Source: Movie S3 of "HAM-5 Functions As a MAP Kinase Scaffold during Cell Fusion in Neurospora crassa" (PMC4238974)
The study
The authors work on germinated asexual spores (germlings) of the filamentous fungus Neurospora crassa, which can sense a nearby genetically identical germling, redirect growth and fuse through conidial anastomosis tubes (CATs). They ask what the protein HAM-5, needed for fusion, does in this process, using phosphoproteomics, protein-interaction tests and live imaging.

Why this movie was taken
To compare HAM-5 with SOFT (SO), another protein needed for fusion. Germlings carry HAM-5-GFP (green) and SO-mCherry (red); the text describes heterokaryons of the two tagged strains, so cells may differ in how much of each colour they carry. No deletion or drug treatment is stated. Spinning-disk confocal, 100x objective. Panels: upper left brightfield, lower left GFP, lower right mCherry, upper right merge of GFP and mCherry. The printed clock runs from 0 to 52 min over 105 frames, about 30 s apart; no scale bar is given. The paper does not say what the bright red bodies inside the cells are.

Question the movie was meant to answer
Where are HAM-5 and SO in neighbouring germlings over time, and how do their locations relate to each other?

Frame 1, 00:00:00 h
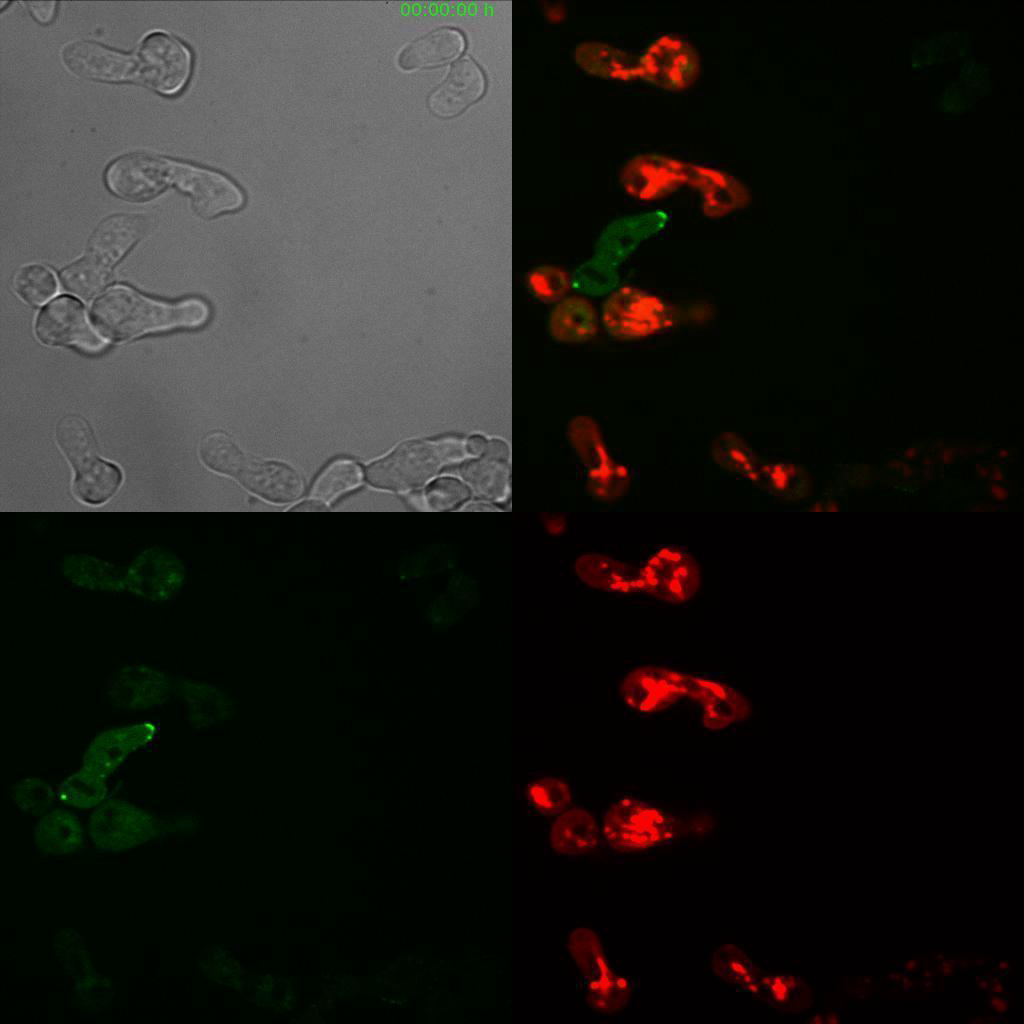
Neurospora germlings are young cells, each a rounded spore with an emerging germ tube, that can find genetically identical neighbours, grow toward them and fuse through CATs. In earlier work, partner tips took turns recruiting the MAP kinase MAK-2 and SO every few minutes, as if alternating between sending and receiving a signal. This movie asks where HAM-5 fits: whether it reaches tips with SO, or when SO is absent.

At the start, one germling in the left-hand cluster is already polarised. Its HAM-5-GFP is concentrated at the germ tube tip, with small puncta in the cytoplasm and another spot at the spore end, beside a small round spore. This tip faces the bent germling above, which has a short bulge on its near side, so the two are probable partners, though attraction is not yet shown. The neighbour's SO-mCherry is spread through the cytoplasm without a clear cap at the bulge. Its HAM-5 is faint and also diffuse.

The HAM-5-rich cell has almost no detectable SO-mCherry, so the comparison must be made between cells. The intense mCherry bodies, possibly vacuoles holding stable mCherry, should not be read as SO at work. No fusion is evident between this pair.

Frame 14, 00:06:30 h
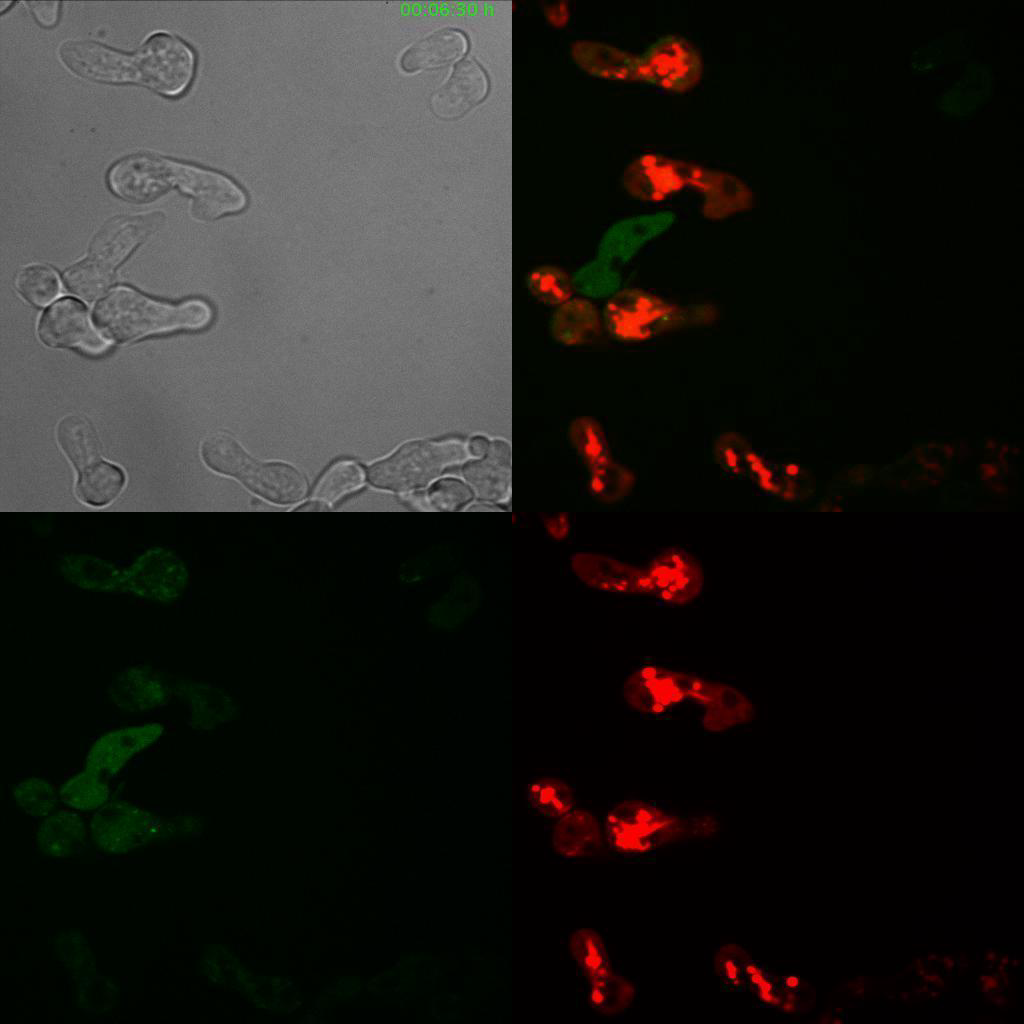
The HAM-5-rich germling has released HAM-5 from its tip and taken apart its puncta. The apical cap peaks near 1:30, thins from about 3:30 and is gone by 6:00, as is the spot beside the small round spore. HAM-5-GFP now fills the cytoplasm, which brightens by almost half as the assemblies vanish, so the protein is dispersed rather than destroyed. The tip keeps facing the bent germling and has advanced slightly, so polarity outlasts the cap.

The distant pair exchanges HAM-5. Its upper cell's tip spot fades within about a minute, its lower cell holds bright puncta at the facing end until about 6:00, and the upper tip begins to regain HAM-5 by 6:30. Partners that take turns in this way fit MAK-2-like alternation.

The bent germling's bulge shows a weak SO-mCherry rim from about 2:00 to 4:00, while HAM-5 caps the opposite tip, and the rim is gone by 5:00 to 6:30. One pairing, partly crowded by intense mCherry bodies, is only a hint of opposite phasing. SO is undetectable in the HAM-5-rich cell, so whether it replaces HAM-5 there is unknown. The main pair remains unfused.

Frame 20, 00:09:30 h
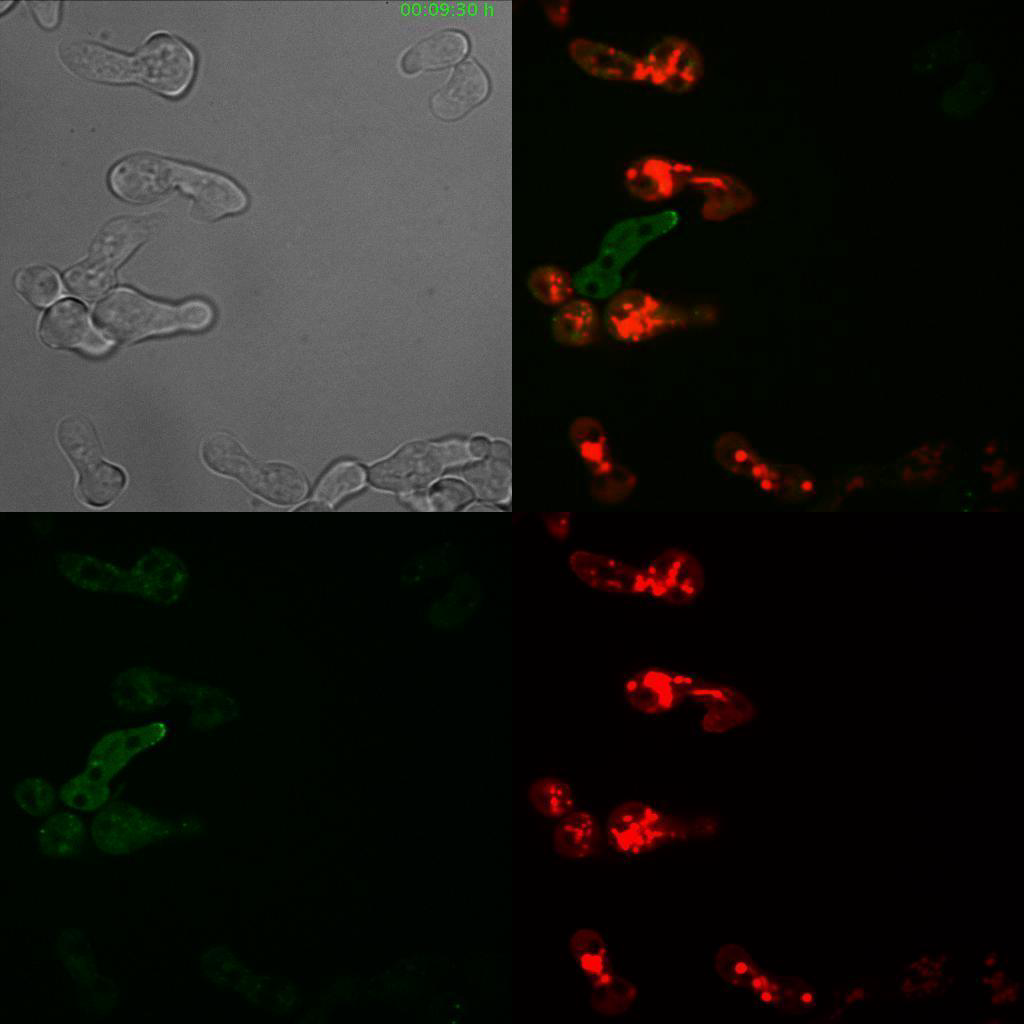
The HAM-5-rich germling has begun a second round of recruitment, putting HAM-5 back at the tip it occupied before. HAM-5-GFP stays dispersed through 8:30, marks the apex faintly at 9:00 and forms a bright apical cap by 9:30. The tip was therefore bare for about three minutes. Return to the same apex, still facing the bent germling's bulge, suggests that a cortical landmark or the partner's signal kept the site marked. Regrouping within a minute fits reassembly of existing protein, which supports dispersal rather than destruction earlier.

In the distant pair, the upper cell holds a HAM-5 spot near its tip from 7:00 onward while the lower cell's HAM-5 stays dispersed, so the two cells are in opposite states through this interval.

The bent germling's bulge shows no clear SO rim while the HAM-5-rich tip is bare. Such a gap is expected if SO gathers only opposite an occupied partner tip, but the mCherry bodies moving back into its germ tube crowd the view. The main pair remains separate.

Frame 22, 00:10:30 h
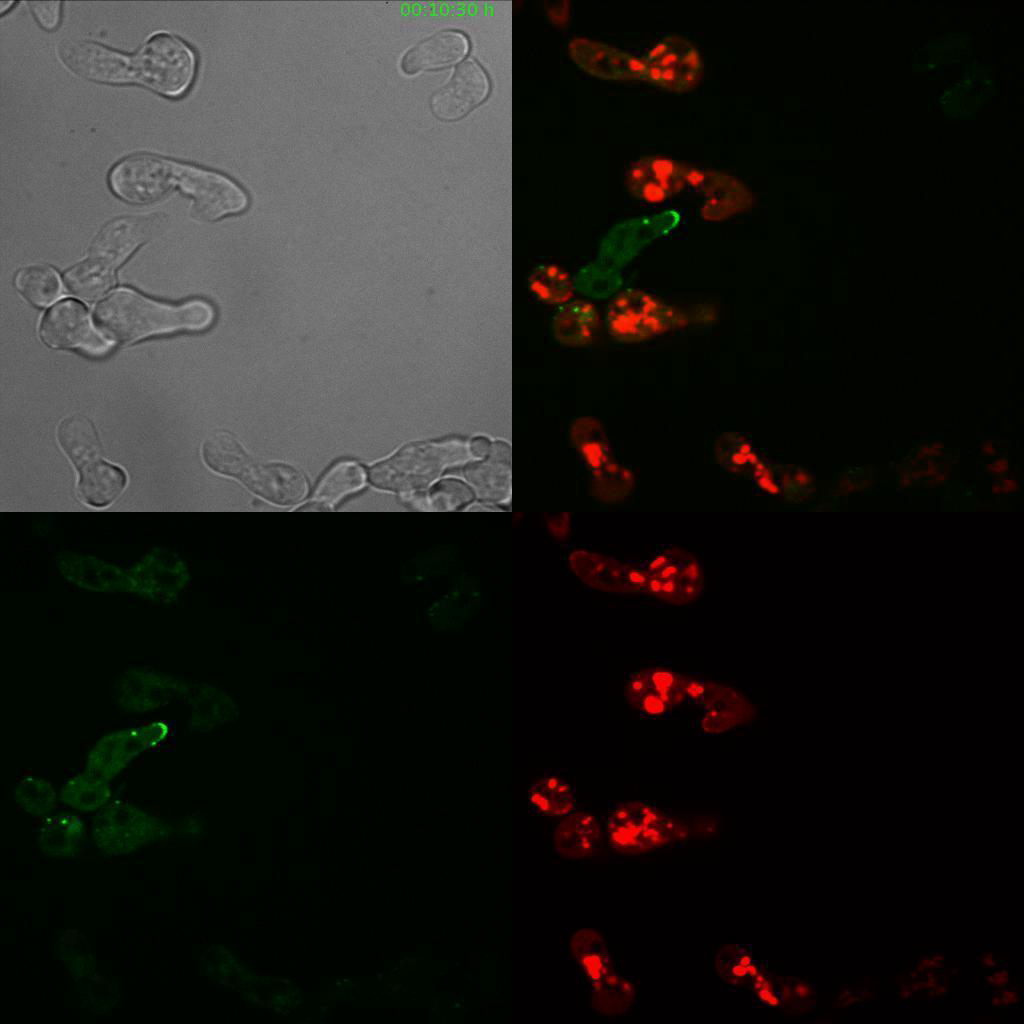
The HAM-5-rich germling is building its second cap. Its HAM-5-GFP brightens and spreads around the apex between 9:30 and 10:30, and larger puncta appear along the flanks just behind the tip. The cytoplasm dims by about a fifth, as expected if assemblies draw on the existing HAM-5 pool. HAM-5 may be gathering MAK-2 pathway kinases there, but no kinase is labelled here.

HAM-5 puncta also brighten in the adjoining spores, most clearly in the lower one on the side facing the cluster. The unfused germling farthest above has only weak, scattered HAM-5, so assembly is not equally strong in every cell. In the distant pair, the upper cell's tip spot weakens and the first puncta return to the lower cell, a new change of turn.

The bent germling's bulge begins to regain a faint SO-mCherry rim facing the new HAM-5 cap. Its intense bodies change from an elongated strand to rounder compartments, strengthening the vacuole interpretation. The pair remains separate.

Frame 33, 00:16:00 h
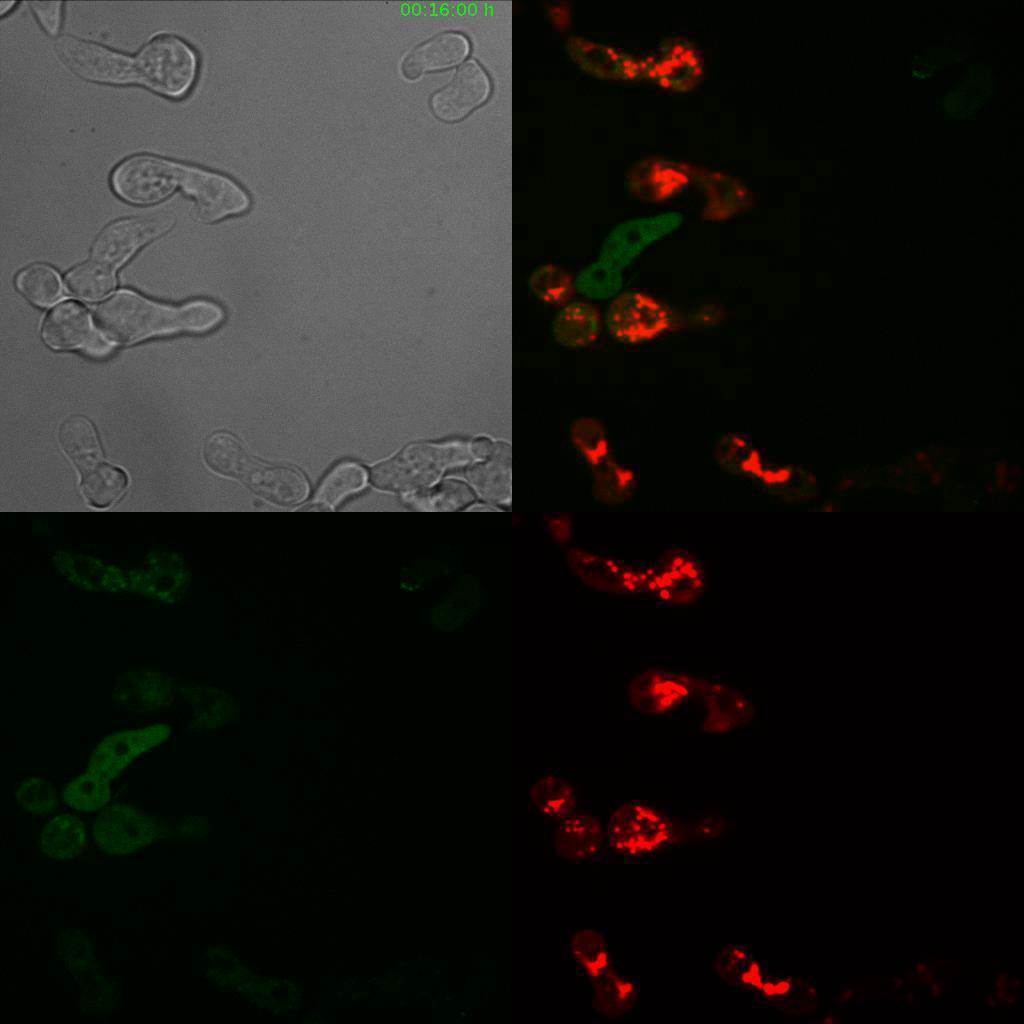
The HAM-5-rich germling has completed a second off-switch, so its HAM-5 recruitment now looks rhythmic. The cap is fullest near 11:30, with puncta along the flanks to the spore, then breaks into separate spots by about 13:30. A tip spot lasts to 15:00 and everything is gone by 16:00. The second on-phase lasted about six minutes, and the two losses are roughly nine and a half minutes apart. The cytoplasm is again evenly filled, apart from dark spaces that are probably nuclei, which HAM-5-GFP is known to avoid (PMC4239118), or vacuoles.

The bent germling recruits SO to its bulge during this round. A smooth SO-mCherry rim lines the edge facing the HAM-5 cap, clearest from 11:00 to 13:00, and is no longer seen from about 14:30 as HAM-5 leaves the opposite tip. SO at one tip opposite HAM-5 at the other is what MAK-2-like phasing predicts.

The distant pair takes two more turns: the lower cell carries HAM-5 puncta to about 15:00, then the upper cell forms a crescent at its tip. Their timing differs from the main tip's, so each pair keeps its own phase. The main pair is unfused.

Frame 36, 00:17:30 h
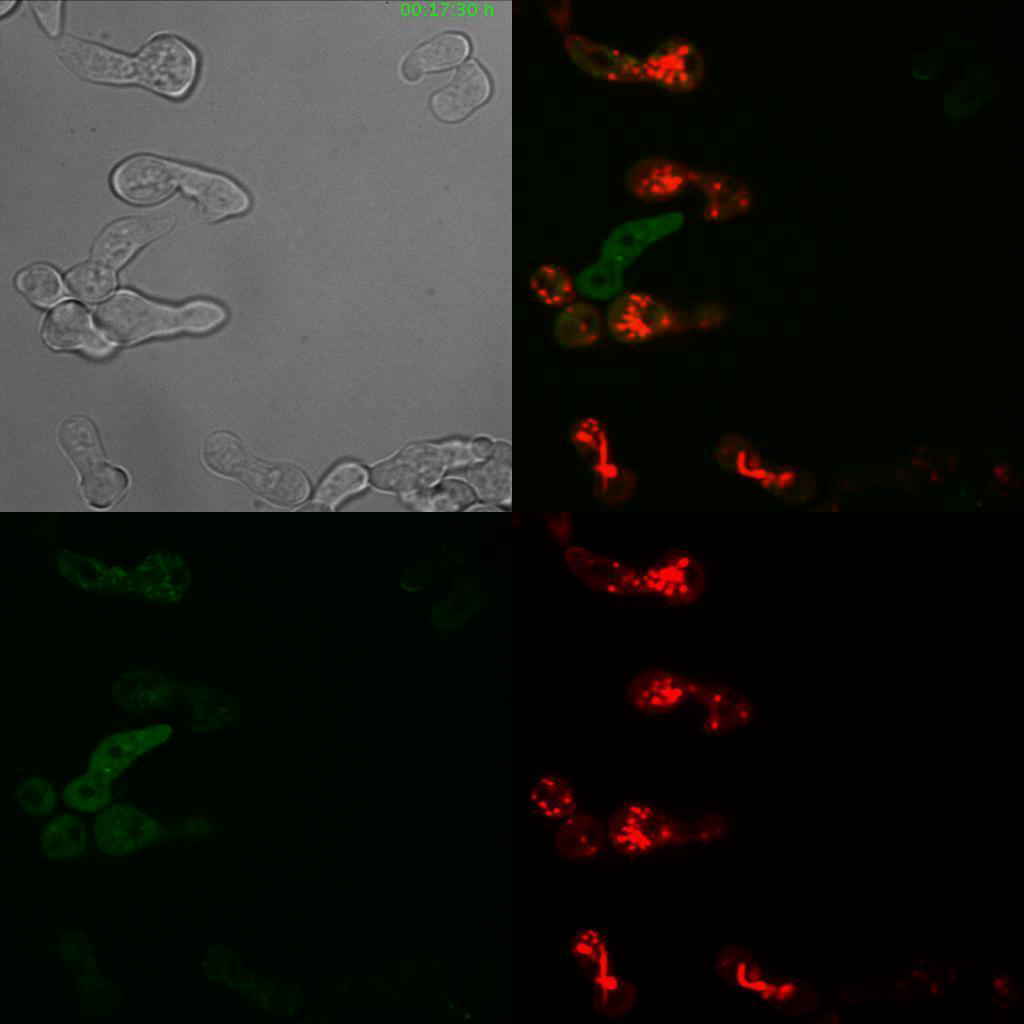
The HAM-5-rich germling stays in its off-phase, with HAM-5-GFP spread through the cytoplasm and no cap at the tip facing the bent germling. By 17:30 a small punctum is visible near the narrowing between germ tube and spore, but one faint spot does not yet make a third round.

Puncta in the lower adjoining spore largely disperse. In the distant pair, the upper cell still holds its HAM-5 crescent, somewhat weaker by 17:00 to 17:30, while the lower cell stays dispersed.

The bent germling's bulge gains rounded mCherry bodies but shows no smooth SO rim. If SO gathers opposite an occupied partner tip, none is expected while the HAM-5-rich tip is bare, so this absence fits opposite phasing rather than arguing against it. In the lowest left germling, similar bodies become a long tube with rounded ends within about 30 seconds. Neurospora vacuoles are known to form such tubules (PMC10124863), so these bodies are probably vacuoles. The pair remains unfused.

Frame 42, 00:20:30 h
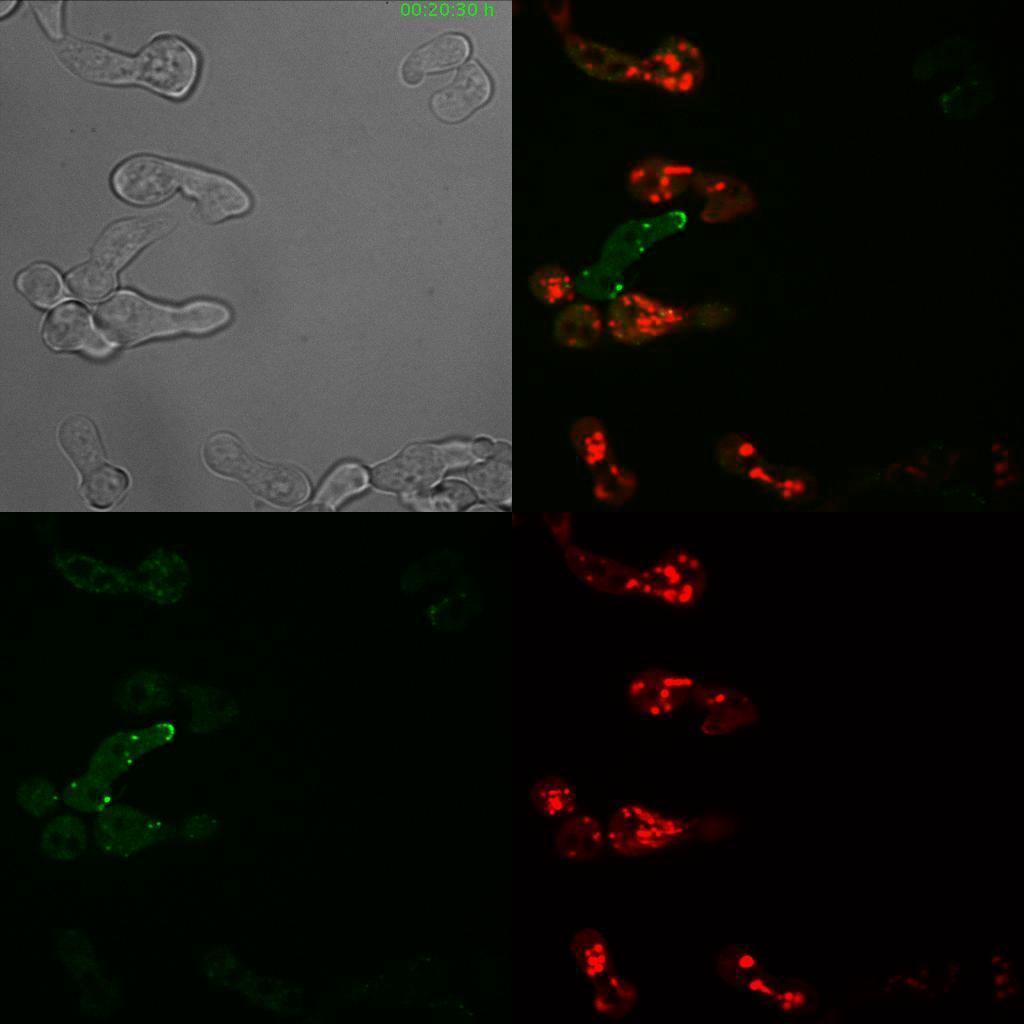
The HAM-5-rich germling has entered its third recruitment round. HAM-5-GFP reappears faintly at the same apex by 18:30 and forms a bright cap by 19:00. Puncta follow from 19:30 at the spore end and then along the germ tube flanks, while the cytoplasm dims. Assembly thus starts at the tip. The cap returns about nine and a half minutes after its previous onset, strong support for an oscillation.

The bent germling gathers SO again. Its bulge has no rim at 19:00, but by 19:30 to 20:30 a smooth SO-mCherry rim lines the edge facing the HAM-5 cap, about a minute after the cap formed. This repeats the pairing seen in the second round and makes opposite recruitment across the gap more convincing.

The distant pair changes turn once more: the upper cell loses its crescent after 19:00, and by 20:30 the lower cell gathers HAM-5 puncta at the end facing it, continuing the alternation seen from the start. The large germling below the HAM-5-rich cell also regains puncta near its neck. The main pair remains unfused.

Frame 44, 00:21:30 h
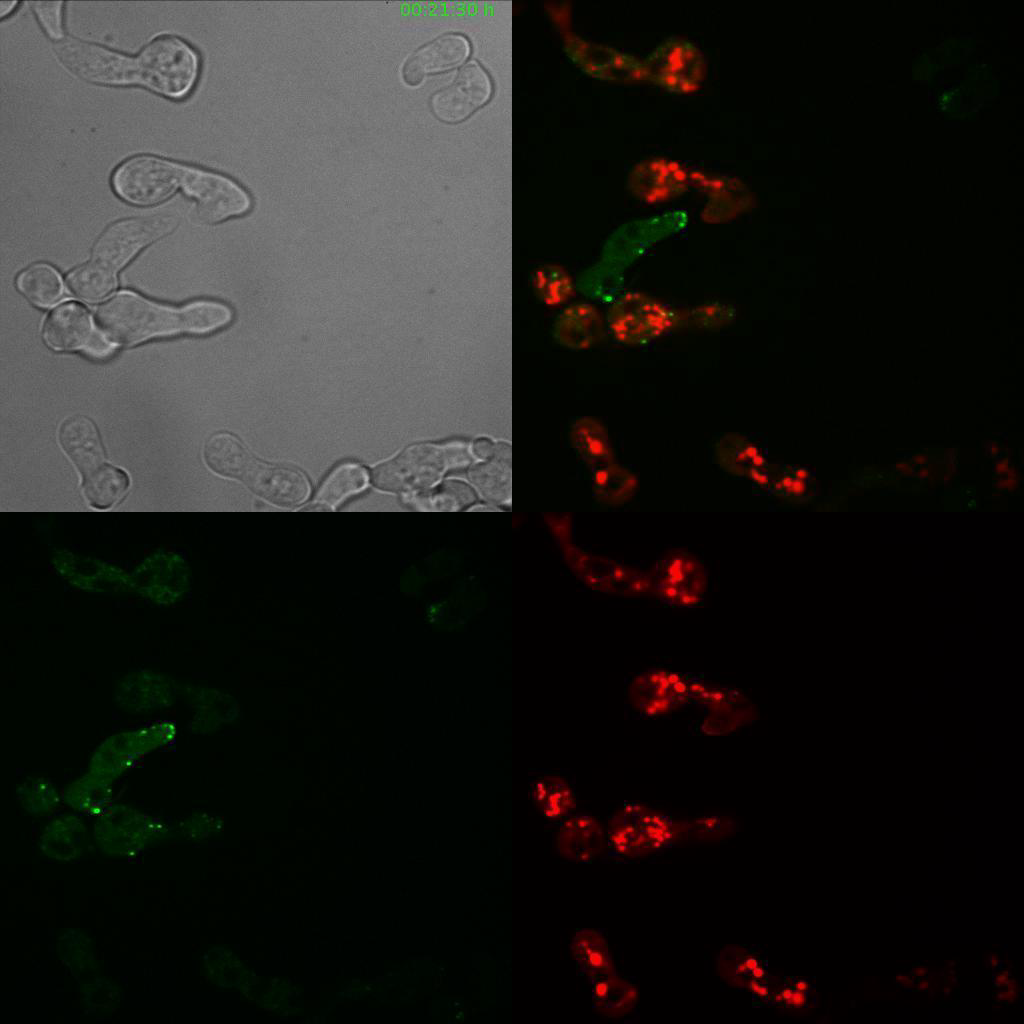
The HAM-5-rich germling is passing from a continuous apical cap to separate assemblies, still within its third on-phase. HAM-5-GFP keeps a bright crescent through 21:00, then by 21:30 begins to resolve into a few puncta around the apex and just behind it, about two and a half minutes after the cap formed. The earlier caps broke up in the same way, so this looks like a repeatable step before dispersal. The strong spot at the spore end persists.

The bent germling holds its SO-mCherry rim along the bulge edge facing the HAM-5 cap. The rim is especially clear at 21:00 and still present at 21:30, so SO stays at this tip while HAM-5 occupies the other, as MAK-2-like phasing predicts. The interior of the bulge stays dimmer, which separates the rim from a general brightening. Its rod-like mCherry body gives way to a chain of rounded ones entering the germ tube, as dynamic vacuoles would.

In the distant pair, the lower cell concentrates its HAM-5 puncta into a brighter spot at the end near its neighbour, while the upper cell stays bare. The small round spore beside the cluster also gains brighter puncta. The main pair remains unfused.

